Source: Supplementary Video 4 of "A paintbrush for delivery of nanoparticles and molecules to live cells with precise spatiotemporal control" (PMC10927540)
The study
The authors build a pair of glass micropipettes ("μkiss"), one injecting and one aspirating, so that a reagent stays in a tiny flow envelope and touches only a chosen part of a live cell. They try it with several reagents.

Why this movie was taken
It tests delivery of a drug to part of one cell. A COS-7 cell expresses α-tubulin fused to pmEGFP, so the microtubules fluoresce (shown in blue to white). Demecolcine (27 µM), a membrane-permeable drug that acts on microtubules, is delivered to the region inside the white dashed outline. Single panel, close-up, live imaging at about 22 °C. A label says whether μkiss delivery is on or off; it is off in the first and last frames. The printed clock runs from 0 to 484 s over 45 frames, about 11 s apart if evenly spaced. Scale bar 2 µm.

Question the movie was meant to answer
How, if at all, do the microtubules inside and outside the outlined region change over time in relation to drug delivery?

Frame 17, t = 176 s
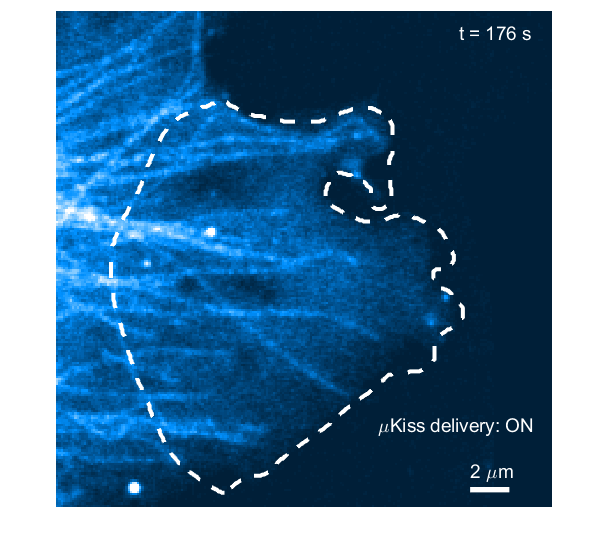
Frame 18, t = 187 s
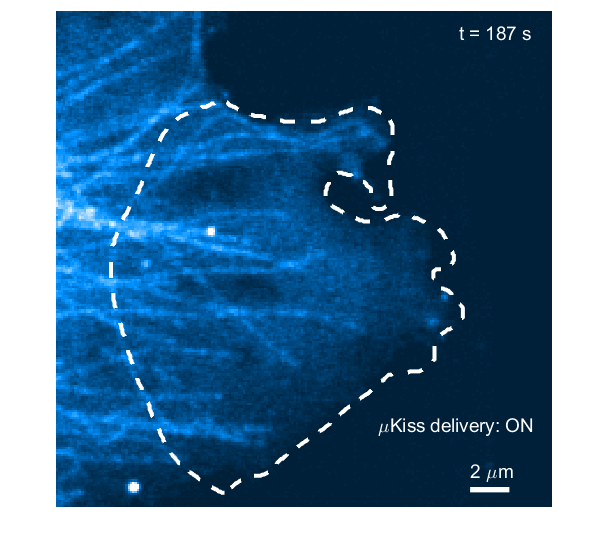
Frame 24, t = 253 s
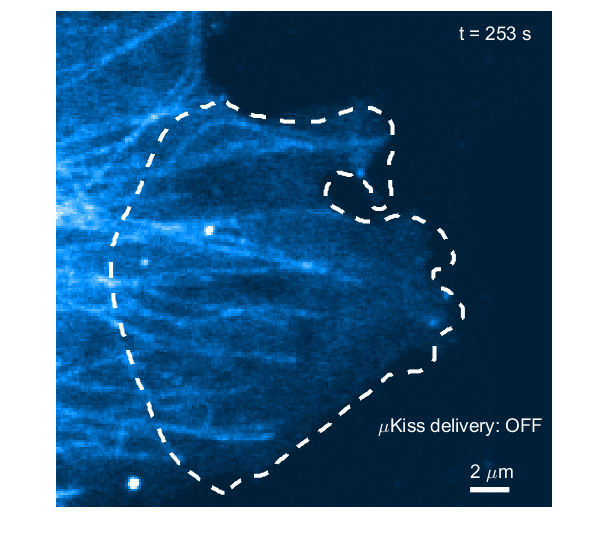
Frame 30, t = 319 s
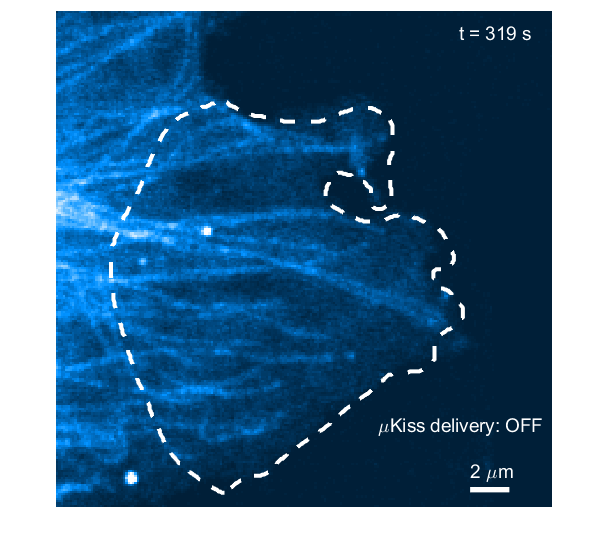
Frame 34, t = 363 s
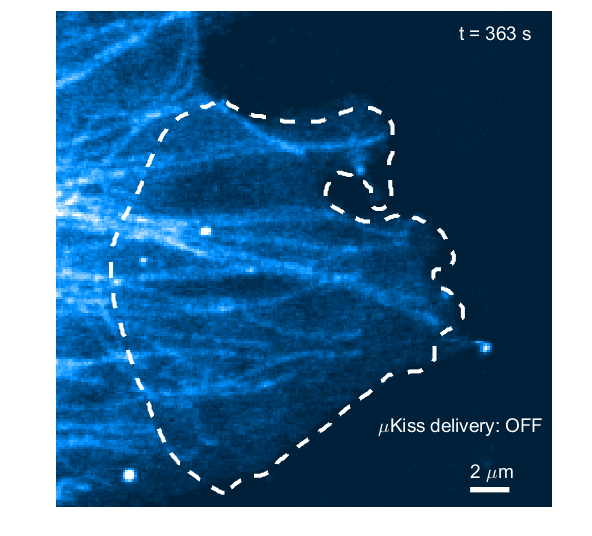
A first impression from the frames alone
Short, bent microtubule pieces persist for about 100 s, possibly detached from the array. Seen: by 231-242 s a short piece stands across the axis of the array. At 253 s it is beside the straight lowest filament, so it existed before that filament broke up. From 275 to 352 s pieces in this area look curved or J-shaped, the last a few µm long, and then fade by 363 s. Known: shrinking plus ends usually leave a stub attached to the base, and an uncapped free minus end tends to disassemble. Inference: these may be severed or broken fragments with protected minus ends (CAMSAP-like), moved by motors or flow. Small fragments could also seed regrowth, although here they disappear and the area stays sparse.

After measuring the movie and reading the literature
A bent microtubule hooks, lingers, then disappears
In one cell recovering from a local drug pulse, one microtubule near the edge bent into a hook, kept that shape for about two minutes and then shrank from its outer end; whether it had been cut loose could not be settled.

What cannot be tested comes first. There is one focal plane, 11 s between frames, no minus-end marker and no untreated microtubule movie, so neither detachment nor a drug effect can be proved here. The count is one hook in one cell.

The hook is real. A bump on the lowest microtubule bundle opens into an arch at 220 s, as delivery goes off, and by 242 s stands across the array beside a straight filament. It reads as one hook about 5 µm long rather than several pieces. It lasts to 352 s, when it is 3.4 µm long and every traced point exceeds the highest value in empty cytoplasm; it is 0.6 µm at 363 s and gone at 374 s. Its elbow stays within about 1 µm from 264 to 363 s, so nothing carries it far. Its end is ordinary: loss from the outer tip at 7-13 µm/min, close to the fastest retraction in the paper's plot. The area does not stay empty; filaments return from about 396 s.

Was it detached? With a clean background control, neither a link to the base nor a link to the upper bundle is detected in 5 of 8 frames from 286 to 363 s, while known filaments are detected in 8 of 8 control measurements. Three results go against a free piece. An upward link is present from 220 to 275 s. A base link is back at 319-330 s, perhaps a crossing filament. An upward link is again above background at 363 s, just as the outer limb has gone. Shortening from the outside with the elbow last is also what an attached filament would do, and an out-of-focus link would look absent. I put free fragment and attached hook about level.

Bending is not special to this spot: a wave higher up at 132-176 s and a loop outside the outline at 264-330 s bring the bends to three. Buckling is the likely cause, but it is inferred, and published pinning points usually last under a minute, shorter than this elbow.

The paper describes and plots only retraction and regrowth. The nearest paper opened, PMC13159159, already shows persistent bends, buckling and rare breakage of looping microtubules in cells. What is left is the setting, a single event after a local demecolcine pulse. Protected minus ends and severing remain speculation.

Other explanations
1. Free fragment for at least part of frames 27-34 (about 40%). For: neither link detected in 5 of 8 frames, while controls are detected 8 of 8; inner leg of the arch seems lost by frame 22; rough elbow curvature 2-3 per µm (my estimate from a check points, resolution limited) is above the 1.5-1.7 per µm reported at break points. Against: a base link in frames 30-31 (could be a crossing filament) and an upward link in frame 34.

2. Attached throughout through the upright limb to the upper bundle (about 40%). For: upward link above null in frames 21-26 and in 34; faint ridge at x 192-199, y 410-430 in frame 34; outer end lost first, elbow last. Against: below null in all of frames 27-33, 7 of 7.

3. Inner end leaves the focal plane (about 15%). Would give the same missing links; one plane, untestable here.

4. Overlap of two or three strands (about 10% for frames 32-33, more for frames 22-31, when the bundle holds several). Overlaps with the above.

5. Artefact (under 3%): more than 10 consecutive frames above background; the central bead moves only about 12 px left and 4 px up in the whole movie.

Minus-end cap or severing enzyme: no evidence either way.

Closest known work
Nearest: PMC13159159 (opened, passages read). Live PtK2 cells with labelled tubulin: microtubules stay bent, buckle, and rarely break at high curvature, including 'breakage of a looping microtubule'. Same: persistent bend, possible break at a bend. Differs: no local depolymerising drug or washout.

PMC4790857 (opened, passages read): local bends in LLC-PK1 cells towards transient pinning points, mostly under 1 minute. Same: local bend at a near-stationary place. Differs: shorter pinning, no drug, no fragment.

Odde 1999, Gupton 2002 and Waterman-Storer & Salmon on bending and breakage: titles seen in their reference lists, not opened.

PMC10927540 (source, passages read): retraction and recovery only.

Left as new: only the setting, one hook after a local demecolcine pulse.

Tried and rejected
Drift or frozen frames as the cause: rejected. Cell-edge tracking to test compression: failed, it caught the drawn outline. First null for the base link (up to 66.5) probably included regrown filaments; replaced by the a check null. Elbow tracker failed in frames 21-24. Bottom bead moves about 33 px up, central one about 4: local motion exists, but I cannot say the bead is in the cell. 'Area stays sparse', 'several pieces' and long-range transport: rejected. Literature searches for drug-induced fragments and severing of bent filaments gave nothing closer.

